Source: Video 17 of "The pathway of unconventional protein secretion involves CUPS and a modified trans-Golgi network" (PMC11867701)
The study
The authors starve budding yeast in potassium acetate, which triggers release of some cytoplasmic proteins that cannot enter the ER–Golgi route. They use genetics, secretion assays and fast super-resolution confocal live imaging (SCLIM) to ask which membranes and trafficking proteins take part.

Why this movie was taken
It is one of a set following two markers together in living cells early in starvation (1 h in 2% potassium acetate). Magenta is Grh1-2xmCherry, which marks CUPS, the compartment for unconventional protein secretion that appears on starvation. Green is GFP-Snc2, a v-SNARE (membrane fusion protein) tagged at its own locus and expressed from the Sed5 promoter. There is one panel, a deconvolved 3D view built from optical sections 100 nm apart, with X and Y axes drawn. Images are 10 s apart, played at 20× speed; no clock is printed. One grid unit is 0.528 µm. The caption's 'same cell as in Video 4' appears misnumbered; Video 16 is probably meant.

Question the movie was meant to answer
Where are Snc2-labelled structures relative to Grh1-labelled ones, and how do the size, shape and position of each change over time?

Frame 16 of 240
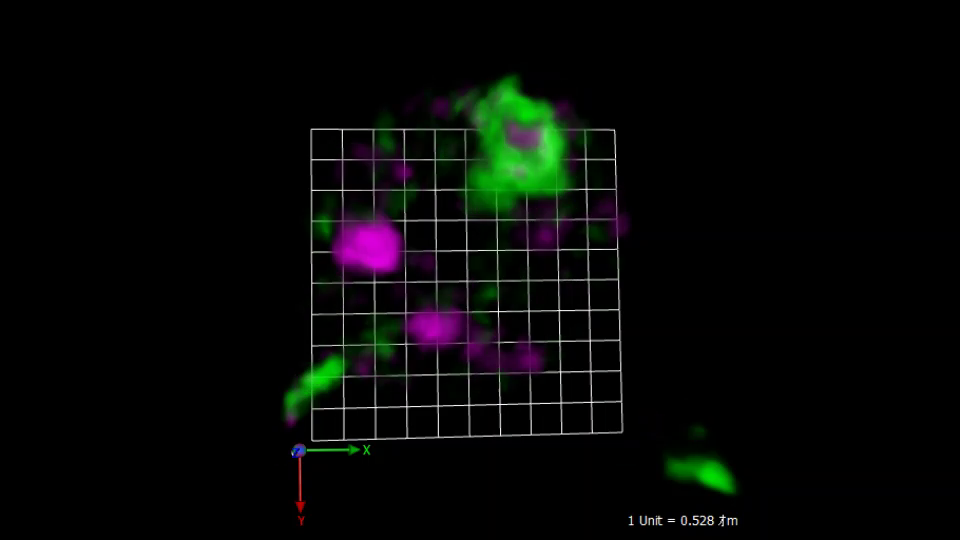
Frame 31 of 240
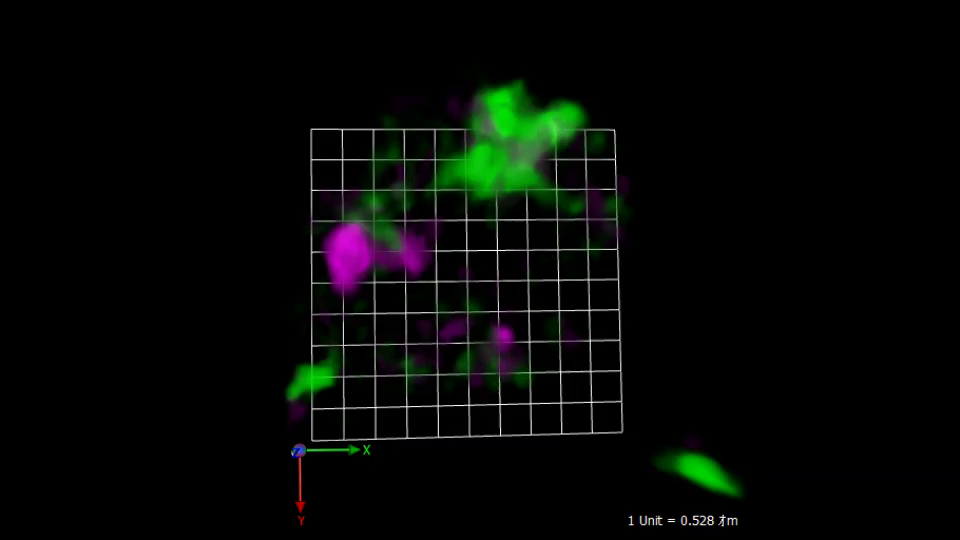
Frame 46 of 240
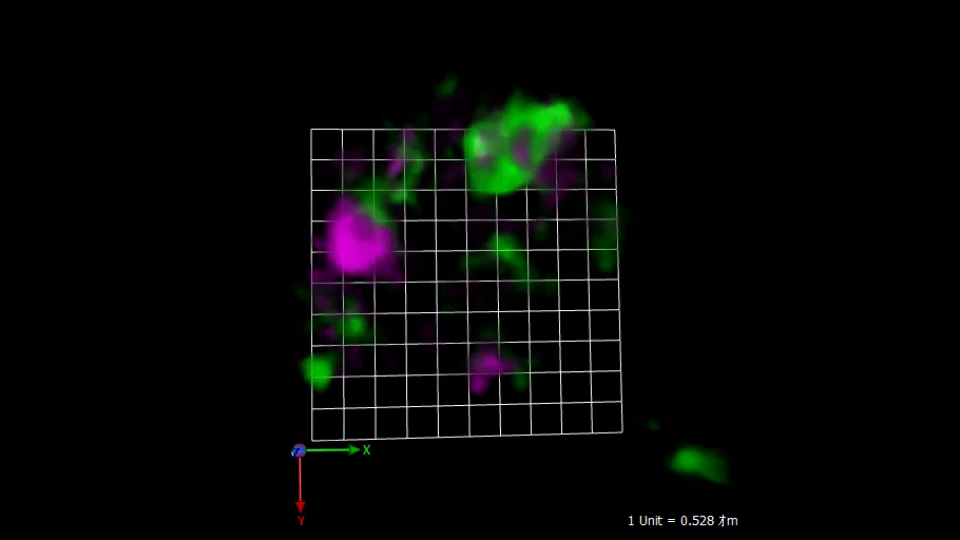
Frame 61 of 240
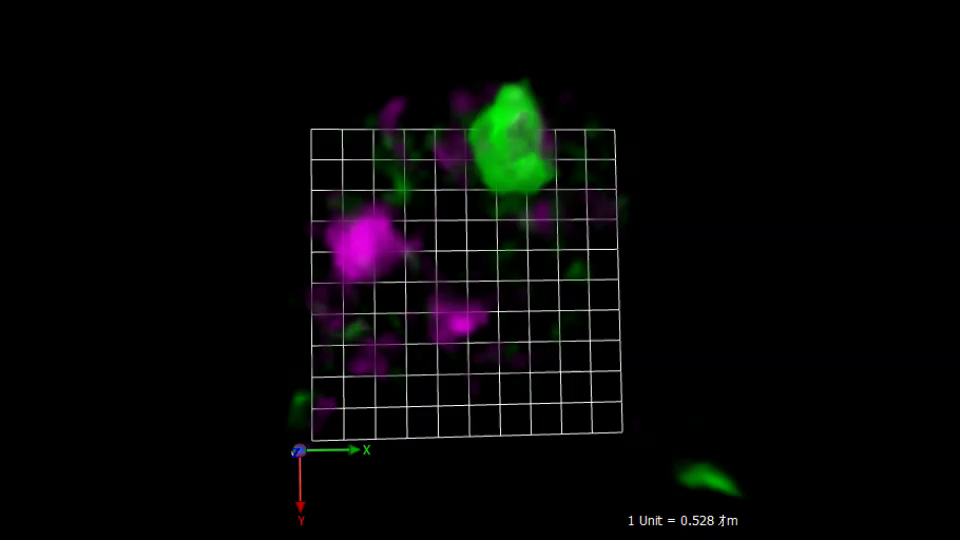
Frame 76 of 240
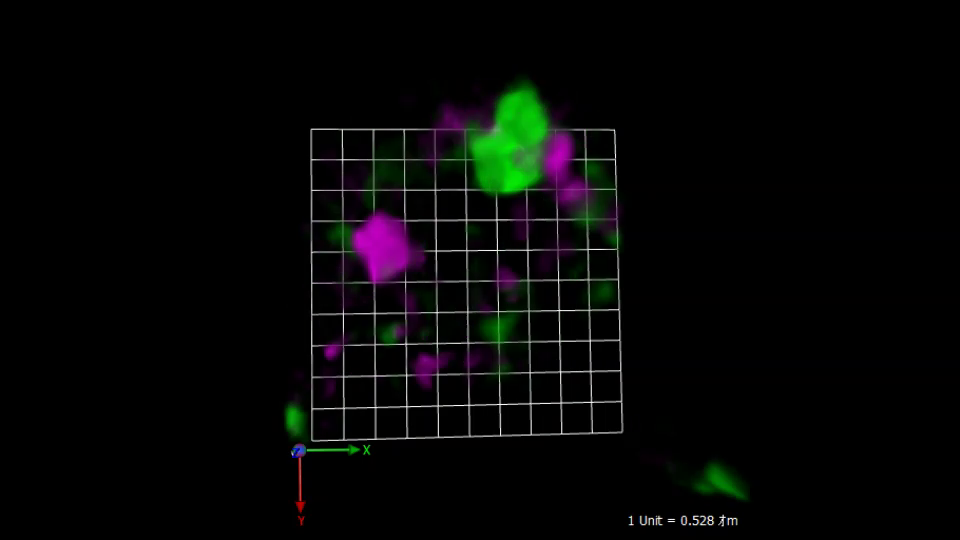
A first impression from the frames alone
Grh1 repeatedly lies inside hollows of the Snc2 compartment. Shown: weak Grh1 fills the ring gap at 10 s, two pockets of about 0.4-0.5 µm at 30 s, a mixed pocket at 60 s, a cleft and arm at 70 s, a corner pocket at 90 s and a bend at 100 s; a dim band crosses the mass near 110 s. The dips in Snc2 coincide with Grh1, so the two membranes seem to exclude each other locally rather than merely overlap. Inference: Snc2 membranes may wrap, cup or assemble around a minor Grh1 pool distinct from the CUPS. A Grh1 element lying in front of Snc2 in the 3D rendering could also replace its signal.

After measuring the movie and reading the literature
Weak Grh1 overlies dips in Snc2 mass
In one compartment of one starving yeast cell, faint Grh1 overlies dimmer patches of a large Snc2 mass at the early time points, but the way the 3D view is drawn would itself darken Snc2 wherever Grh1 lies in front, so wrapping or exclusion is not shown.

The deciding test, depth sections, cannot be run on a rendered movie, and the pattern did not repeat in any of four other movies. What follows concerns one compartment in one cell.

Early in starvation this cell holds a large Snc2 compartment, about 1.5-2.6 µm² in projection, and a separate bright CUPS. The first reader saw faint Grh1 in hollows of the Snc2 mass and suggested that the membranes exclude each other or that Snc2 wraps Grh1.

The co-location is real but narrower than claimed. In the first seven time points, Snc2 dips contain about 2.3-3.4 times as much Grh1 as the rest of the mass, and the match beats Grh1 borrowed from other times (0.37 v 0.05). Grh1 covers more of the Snc2 footprint than of random places in the cell, significantly in 6 of the first 9 time points, though thickness was not matched and it exceeds the adjacent rim in only 8 of 16. Bleed-through is unlikely, since the later Snc2 mass is equally bright with almost no red. The overlap is gone by 90 s, while the CUPS signal is still high. Against the claim, only 10 of 19 dips hold Grh1, the 90 s pocket fails, and later clefts are essentially Grh1-free.

Exclusion is not supported. The white grid behind the cell shows that modest magenta is strongly opaque: about a quarter of the background passes at level 70. In 9 of 11 Grh1-containing dips, Snc2 is no darker than Grh1 lying in front would make it; the 0 s and 120 s dips are darker. Green is opaque too, so Grh1 behind thick Snc2 would be hidden. Unrelated Grh1 speckle pasted in front of a smooth Snc2 mass gives correlations of 0.71-0.94. Real values are lower and some pockets greener than predicted, so Grh1 is probably partly level with or mixed into Snc2, as whitish pixels suggest. Two pockets, at 10 and 30 s, are bordered by Snc2 on all sides in projection, so partial enclosure remains possible.

The paper prints the first time point in Fig. S4B without comment on the pocket. It reports Snc2/TGN-CUPS contacts and CUPS enwrapping the modified TGN, the reverse arrangement. The group's earlier EM described an unidentified saccule engulfing Grh1 membranes, so wrapping is plausible but unproven.

Verdict: seen, an early Grh1-Snc2 overlap in one compartment, an extension of known contacts. Untested: depth, enclosure and cause. Orthogonal sections of the original stack at 10 and 30 s would settle it.

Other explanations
1. Snc2 membrane wraps or cups a minor Grh1 pool: about 12%. For: full projected closure at 10 and 30 s (2 pockets); the 0 s dip is darker than occlusion predicts. Against: 9 of 19 dips without Grh1, open clefts, rendering sufficient in 9 of 11, no depth view, 0 of 4 movies.

2. True local exclusion of two membranes side by side: about 8%. For: dip-Grh1 correlation beats the time shuffle. Against: most dips shallower than occlusion predicts, mixed whitish pixels, correlation near 0 at 80 s.

3. Chance overlap with Grh1 speckle in a thick or crowded part of the cell: about 10%. Against: 26-65% coverage v 0-7% elsewhere at 0-30 and 60 s. For: thickness not matched; 40, 50 and 80 s not significant; no excess in V5, V16 or V13.

4. GFP bleed-through: very unlikely. The late compartment is as bright or brighter (green 180-202) yet has red of only 5-13, and red sits at green minima.

5. Later loss through mCherry fading: partly possible after 100 s (CUPS signal falls from 433k to 88k). It does not explain 90 s (CUPS 455k, compartment Grh1 about 5).

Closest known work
Nearest: PMC11867701 (opened): same cells and markers; reports contact, insertion and CUPS enwrapping the modified TGN. Left as new: a minor Grh1 pool over or within one large Snc2 mass, with Snc2 outside; not described there.

PMC4868542 (opened by keyword passages): CLEM and immuno-EM show a saccule of unknown origin engulfing Grh1 vesicles and tubules, in 15% of CUPS at 45 min and 50% at 2.5 h. Same topology as the wrapping idea. Differs: about 200 nm, EM, Snf7 involvement, and the passages read do not identify Snc2 on the saccule.

PMC10950332 (opened by keyword passages): growth-phase SCLIM puts Grh1 earliest in maturation; nothing about starvation in the passages read.

PMC10361720 (opened by keyword passages): Tlg2 sub-compartment adjacent to, mostly separate from, Sec7; precedent for neighbouring zones, without Grh1.

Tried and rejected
- Rotating the Grh1 channel about the compartment centroid: broad, mixed null (p 0.00-0.94), inconclusive because Grh1 is off-centre. Supplemented by time shuffle and random placement.
- First cross-movie dip scan printed nothing. The second infilled true pockets as if they were grid lines and lost the main-movie signal (-0.12); its object statistics are discarded. A thin-line mask restored it. Grid transmission in checks uses grid pixels only and agrees.
- A linear opacity guess predicted too little occlusion and was replaced by the grid calibration.
- Adjacent-rim comparison added on rechecking: 8 of 16 here, 0 in V5, V16 and V13.
- Bleed-through rejected.
- Orthogonal slices: cannot be run on a rendered movie.

